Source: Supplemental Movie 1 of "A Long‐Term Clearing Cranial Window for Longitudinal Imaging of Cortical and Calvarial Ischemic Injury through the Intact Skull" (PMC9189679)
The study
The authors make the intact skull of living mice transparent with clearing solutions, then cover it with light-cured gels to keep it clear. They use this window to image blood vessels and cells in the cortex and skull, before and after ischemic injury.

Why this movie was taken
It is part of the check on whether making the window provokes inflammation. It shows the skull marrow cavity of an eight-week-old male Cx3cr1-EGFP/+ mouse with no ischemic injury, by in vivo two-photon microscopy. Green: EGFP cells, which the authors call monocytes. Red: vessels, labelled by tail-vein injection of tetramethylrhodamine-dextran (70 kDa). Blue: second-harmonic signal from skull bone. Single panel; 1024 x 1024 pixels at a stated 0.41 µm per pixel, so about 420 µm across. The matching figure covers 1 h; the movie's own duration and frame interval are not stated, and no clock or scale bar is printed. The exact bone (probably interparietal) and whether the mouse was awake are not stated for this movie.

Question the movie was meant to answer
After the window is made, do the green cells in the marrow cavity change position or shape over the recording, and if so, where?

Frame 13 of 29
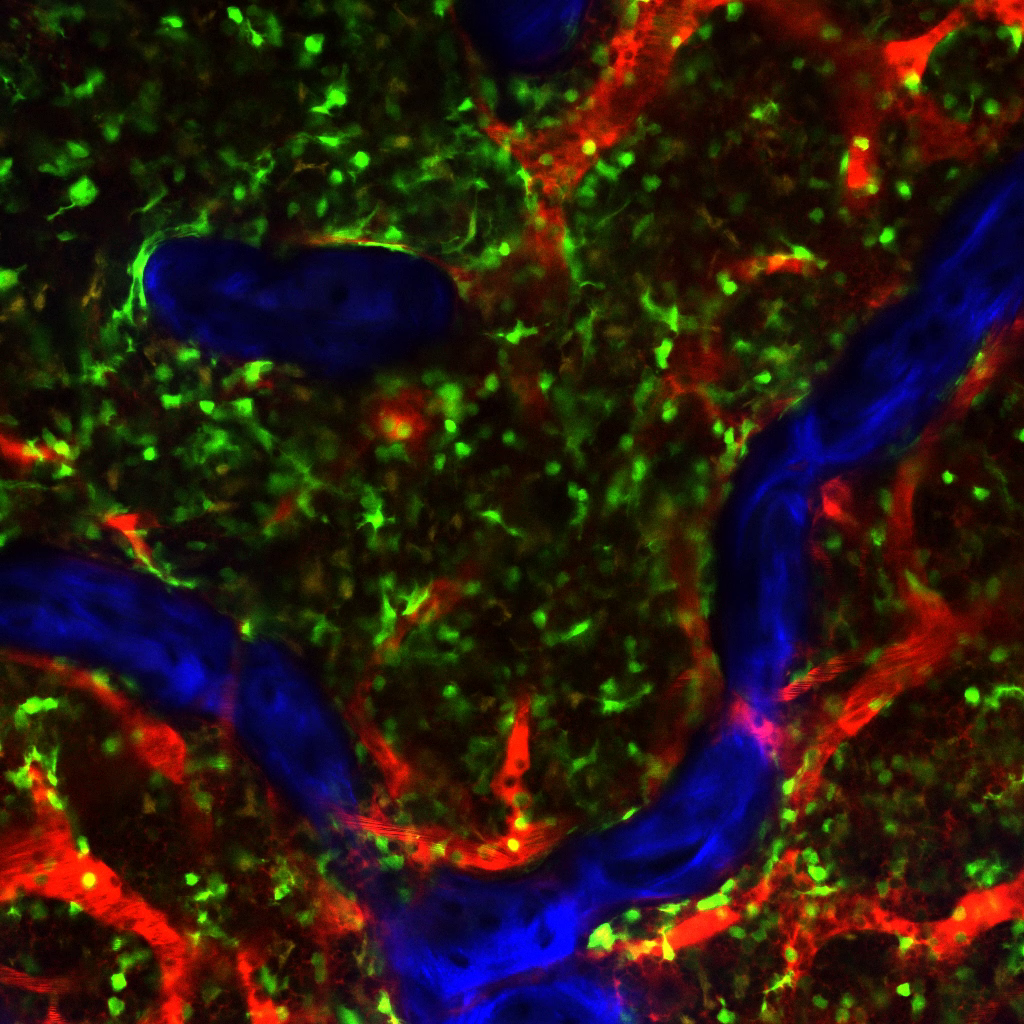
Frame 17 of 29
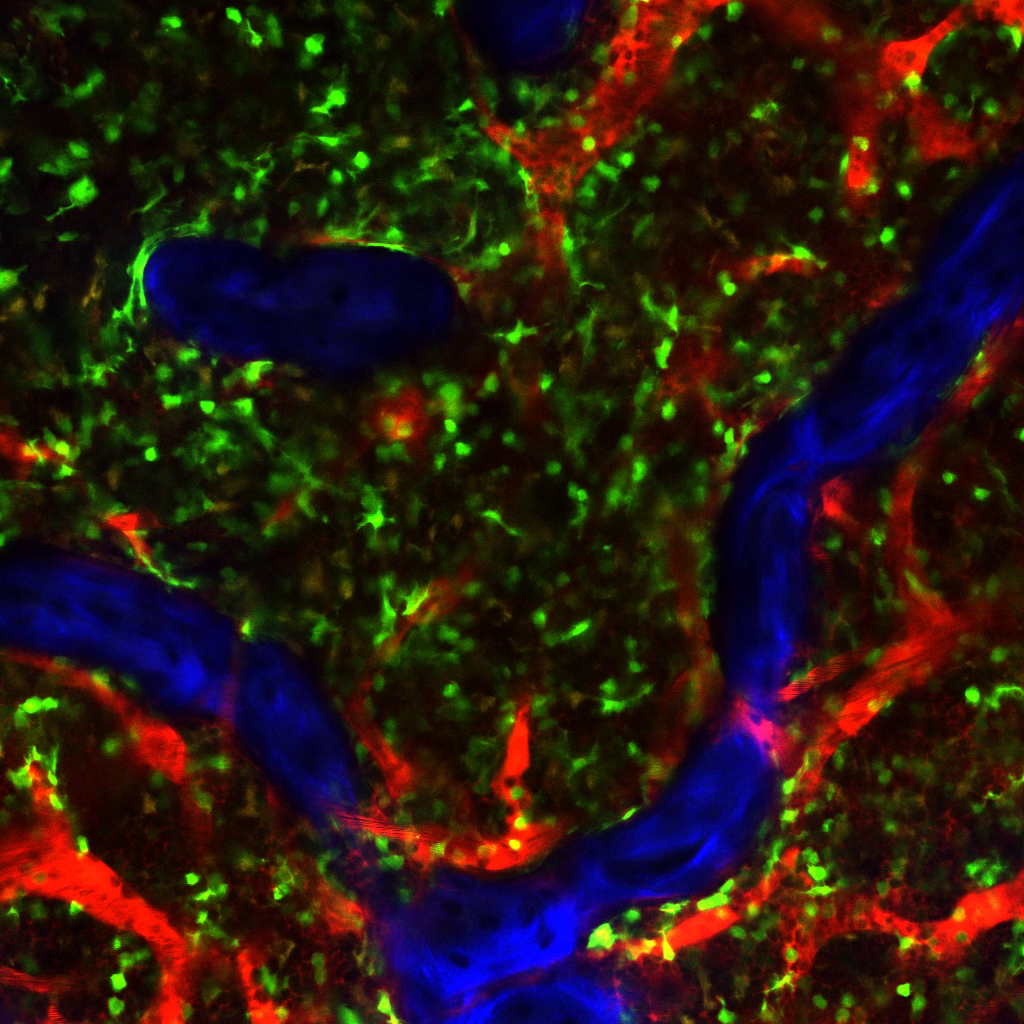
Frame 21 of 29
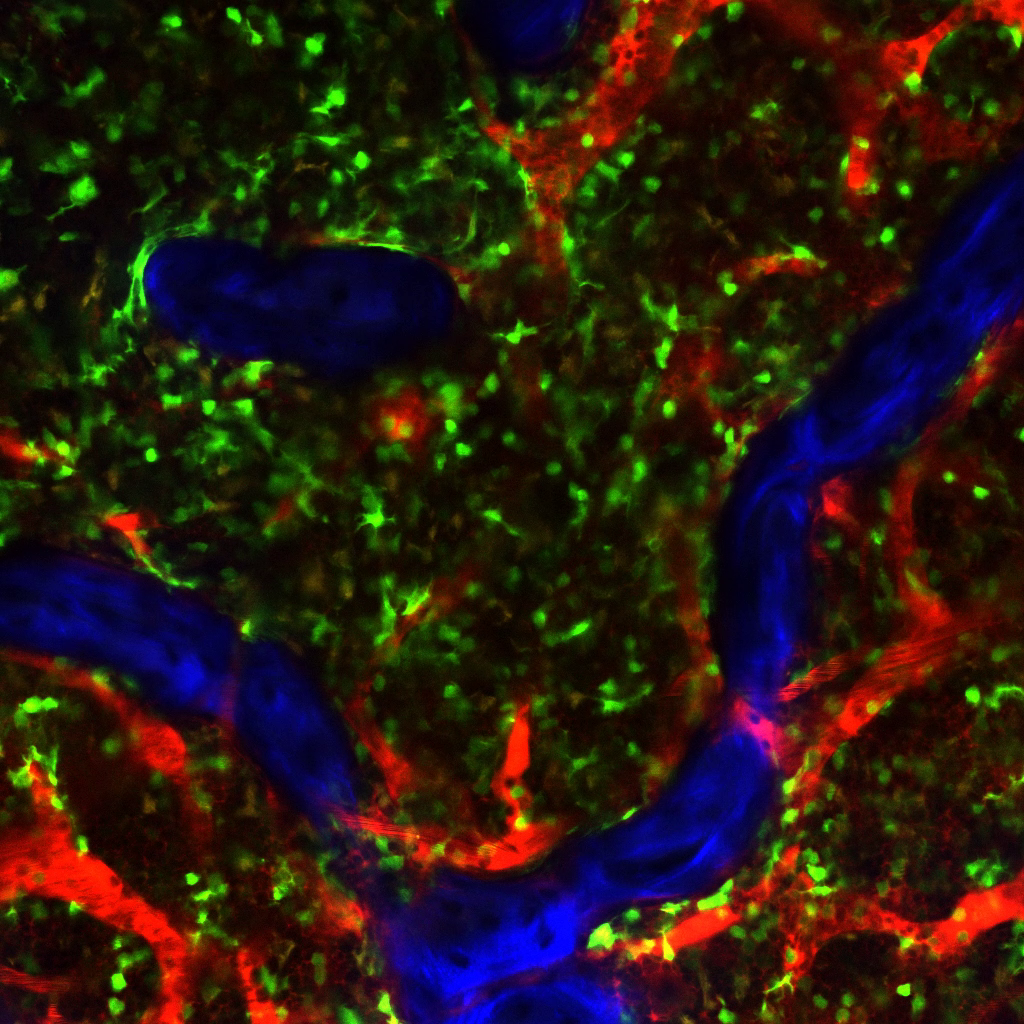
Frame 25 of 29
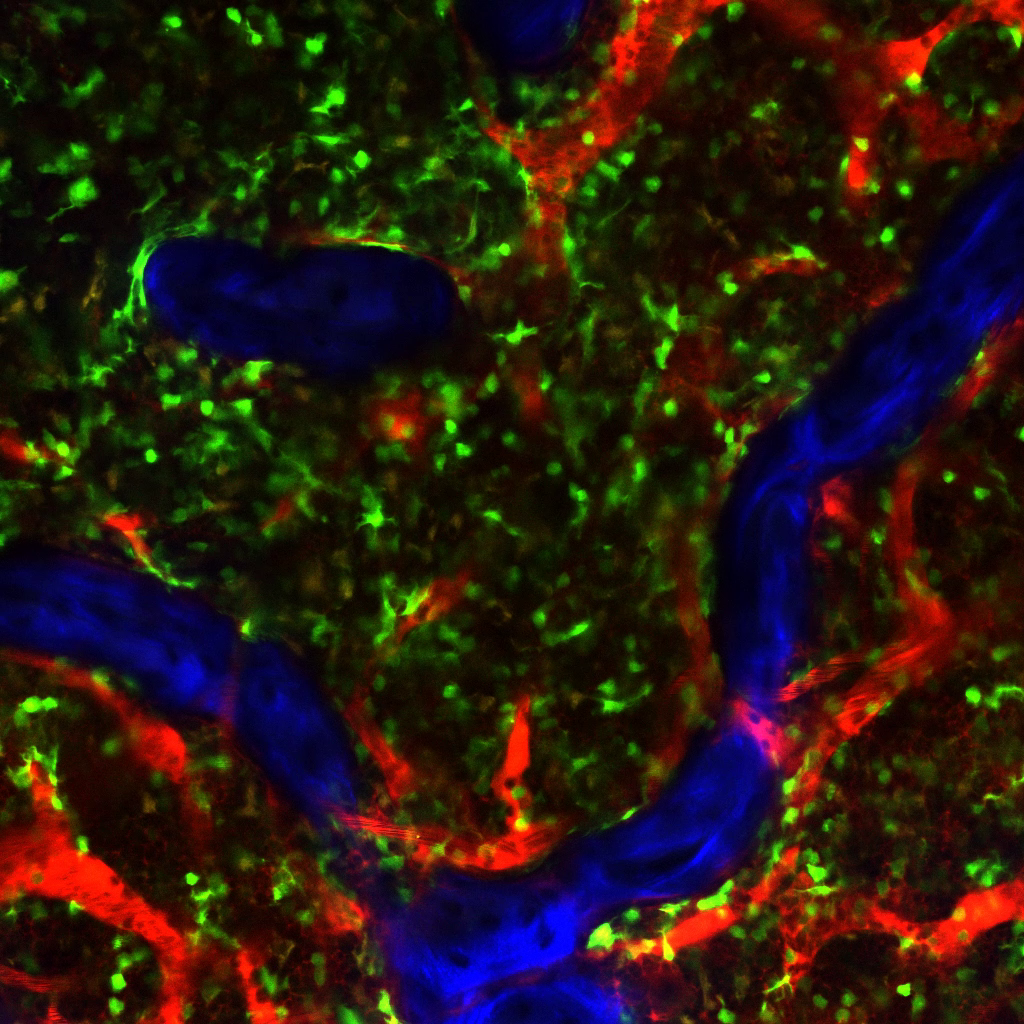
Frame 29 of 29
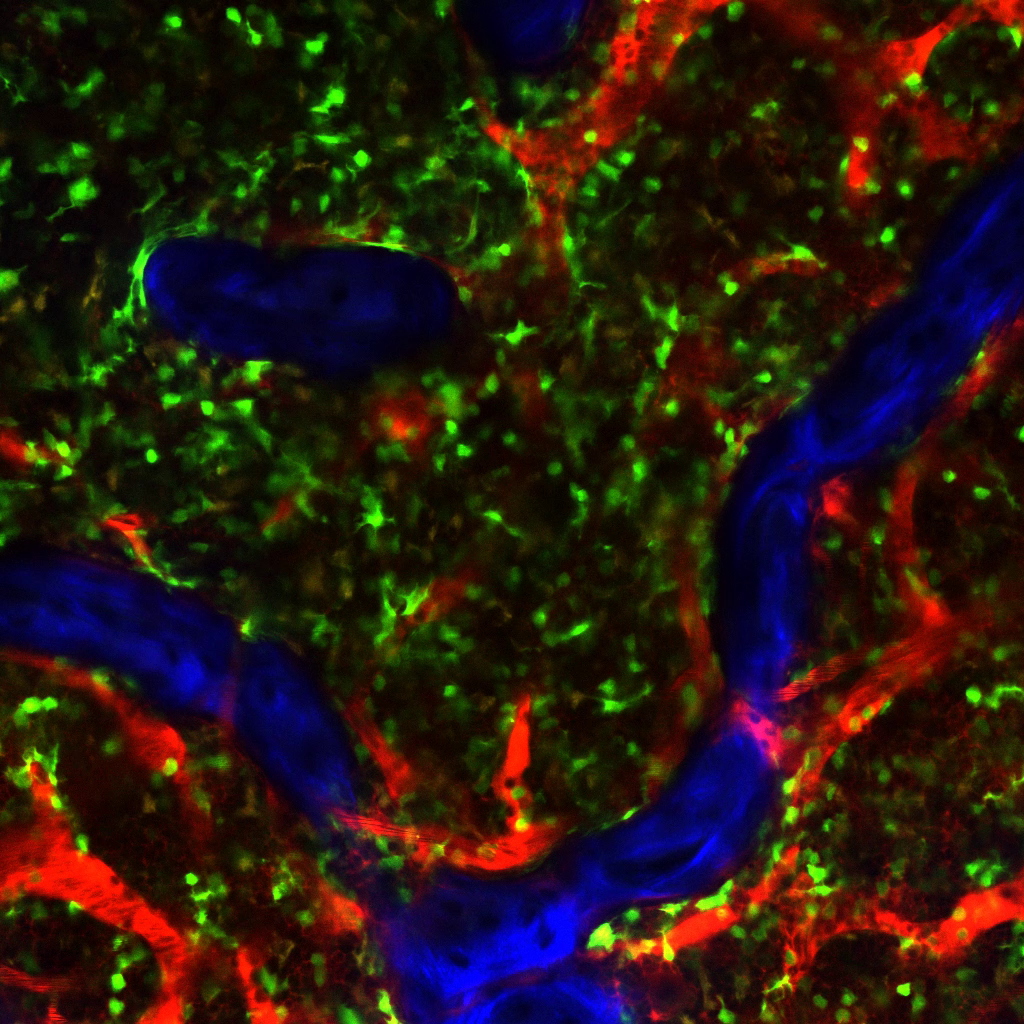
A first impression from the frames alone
A vessel clears of blood-cell shadows and then stays plasma-filled, with round shadows held in its neck. The vessel is mottled with dark shadows through frame 10. Over frames 11-13 its chamber fills with dextran, and it stays nearly uniform to the end, while at least one round shadow keeps its place in the narrow part. A lasting one-way switch differs from the ordinary flicker in neighbouring vessels. A cell lodged in the neck could admit plasma but exclude red cells; plasma skimming after a flow redistribution, or a tissue pillar newly outlined by dextran, could look the same. If it is a plug, single leukocytes can gate marrow perfusion without injury.

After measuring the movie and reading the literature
Marrow vessel swaps packed cells for plasma
In one small vessel in a living mouse's skull marrow, slowly shuffling packed blood cells gave way within about three frames to dyed plasma that stayed to the end of the movie, while one round shadow kept its place in the neck and a green immune cell later settled beside it.

What caused the event is untested: there is no flow measurement, depth stack or cell label, and it is one vessel in one mouse. The event itself is real. A small upright marrow vessel begins the movie filled with round dark shadows, the outlines of blood cells in dyed plasma. Over frames 10-13 they go and the chamber brightens from about 150 to 243 grey levels. No dark pixels remain in 14 of 14 frames from 16 to 29. Bone does not shift and the surrounding tissue shows no jump. No other place in the vessel field has a comparable step, and 0 of 170 other vessel tiles stay shadow-free in the late frames.

The first reader's account needs three corrections. First, the earlier state was probably not ordinary fast flow. Its shadows persist from frame to frame but rearrange over several frames, a pattern matched by only 2 of 170 tiles. Persistence alone is not unusual, however: 66 of 170 tiles are as high. Slow or nearly stalled is therefore the limit of the claim. Second, the neck shadow is present from frame 2 (28 of 29 frames), so it did not arrive to cause the change; it may be a retained cell or a tissue pillar. Third, the reader missed a green cell that moves about 4 um into the neck and settles beside that shadow. Its half-rise, frame 15, is three frames after the chamber's. It may help hold the new state, but timing does not make it the trigger.

The best reading, about 55%, is a slow, packed side vessel that cleared and then admitted plasma but not red cells past a narrowed neck. The main rival is upstream redistribution of flow, with the neck cells incidental. Clipping of red in the late frames (96% of chamber pixels) hides faint texture, and no control movie excludes an effect of laser or window.

The paper does not report the switch; it says some cells in vessels move and stresses stability. Figure 4C pictures this vessel already plasma-filled at '0 min' and bright at '60 min'. By eye, '0 min' matches the movie's end, so the two clocks probably differ. Figure S2B appears to be the same field, in interparietal bone, and adds nothing on the event.

Capillary stalls are known in brain (PMC10495839), including with monocytes (PMC11537984). What is left as new is this sequence in one marrow vessel: a new case of a known kind.

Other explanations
Causes of the switch (with the best reading, these sum to about 100%):
1. Upstream flow redistribution or plasma skimming, neck cells incidental: about 25%. For: neck shadow predates the switch; no visible trigger. Against: no comparable step in neighbouring or connected vessel tiles.
2. Fast flow after frame 16 averaging shadows away: about 8%. Against: averaging should give intermediate grey and 0 of 170 other tiles look like this; clipping prevents full exclusion.
3. Focus or tissue shift: about 5%. Against: no registration shift, no jump in surrounding tissue, outline kept.
4. Laser- or window-related injury, clotting or other: about 7%; no control movie exists to test it.
Separate question, identity of the neck shadow: a permanent pillar or wall fold, about 30%. For: fixed from frame 2 to 29. Against: round, cell-sized; it cannot explain the chamber clearing or the mobile GFP cell.
Display scaling and bleaching: rejected, global red falls while the chamber rises.

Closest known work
Nearest opened: PMC10495839, cortical capillary stalls, defined by red-cell shadows staying in place for two or more frames, with raised frame-to-frame correlation; most last under 8 s. Same: the criterion. Differs: brain; no switch to lasting plasma filling in the parts read.
PMC11537984 (opened): neutrophils and Iba1-eGFP monocytes in blocked cortical capillaries of Alzheimer mice; stalled monocytes no larger than their capillary. Same: reporter-labelled monocytes at a block. Differs: tissue, disease, no plasma-clearing sequence in the passages read.
PMC8962364 (opened): pericyte loss raises stalled capillary segments in brain, attributed to leukocyte adhesion; OCT angiography.
PMC7156750 (opened): calvarial marrow vessels, sinusoid red-cell velocity 0.2 mm/s and density about 45%. Same tissue; no stall or plasma-filled vessel in the passages read.
PMC5527048 (opened): marrow megakaryocyte imaging; nothing relevant in the passages read.
PMC11710454 (not opened, abstract): about 2% of cortical capillaries stalled in APP/PS1 mice, attributed to neutrophils.
Left as new: one marrow vessel changing from packed cells to lasting plasma, with a GFP cell lodging in its neck afterwards. Ten searches found no report of this sequence, but they cover titles and abstracts only.

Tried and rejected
Focus or drift, repeated frames, bleaching and display scaling: rejected. Similar switches elsewhere: none of comparable size in 628 tiles. My first test of stasis, lag-1 correlation against five chosen flowing patches, was too favourable: across 170 eroded tiles, 66 are as persistent, and several unchosen patches in a check reach 0.89-0.99 without edge removal. I therefore dropped 'stalled' to 'slow or nearly stalled'. A plug arriving at frames 10-11: not supported by timing. Dead end: unsettled, the vessel narrows and continues faintly upward near (515,700). Reversed playback: unlikely, red and green both fall through the movie. Late chamber correlation not used, as clipping inflates it. A check returned nothing, so figure-to-frame matching is by eye.

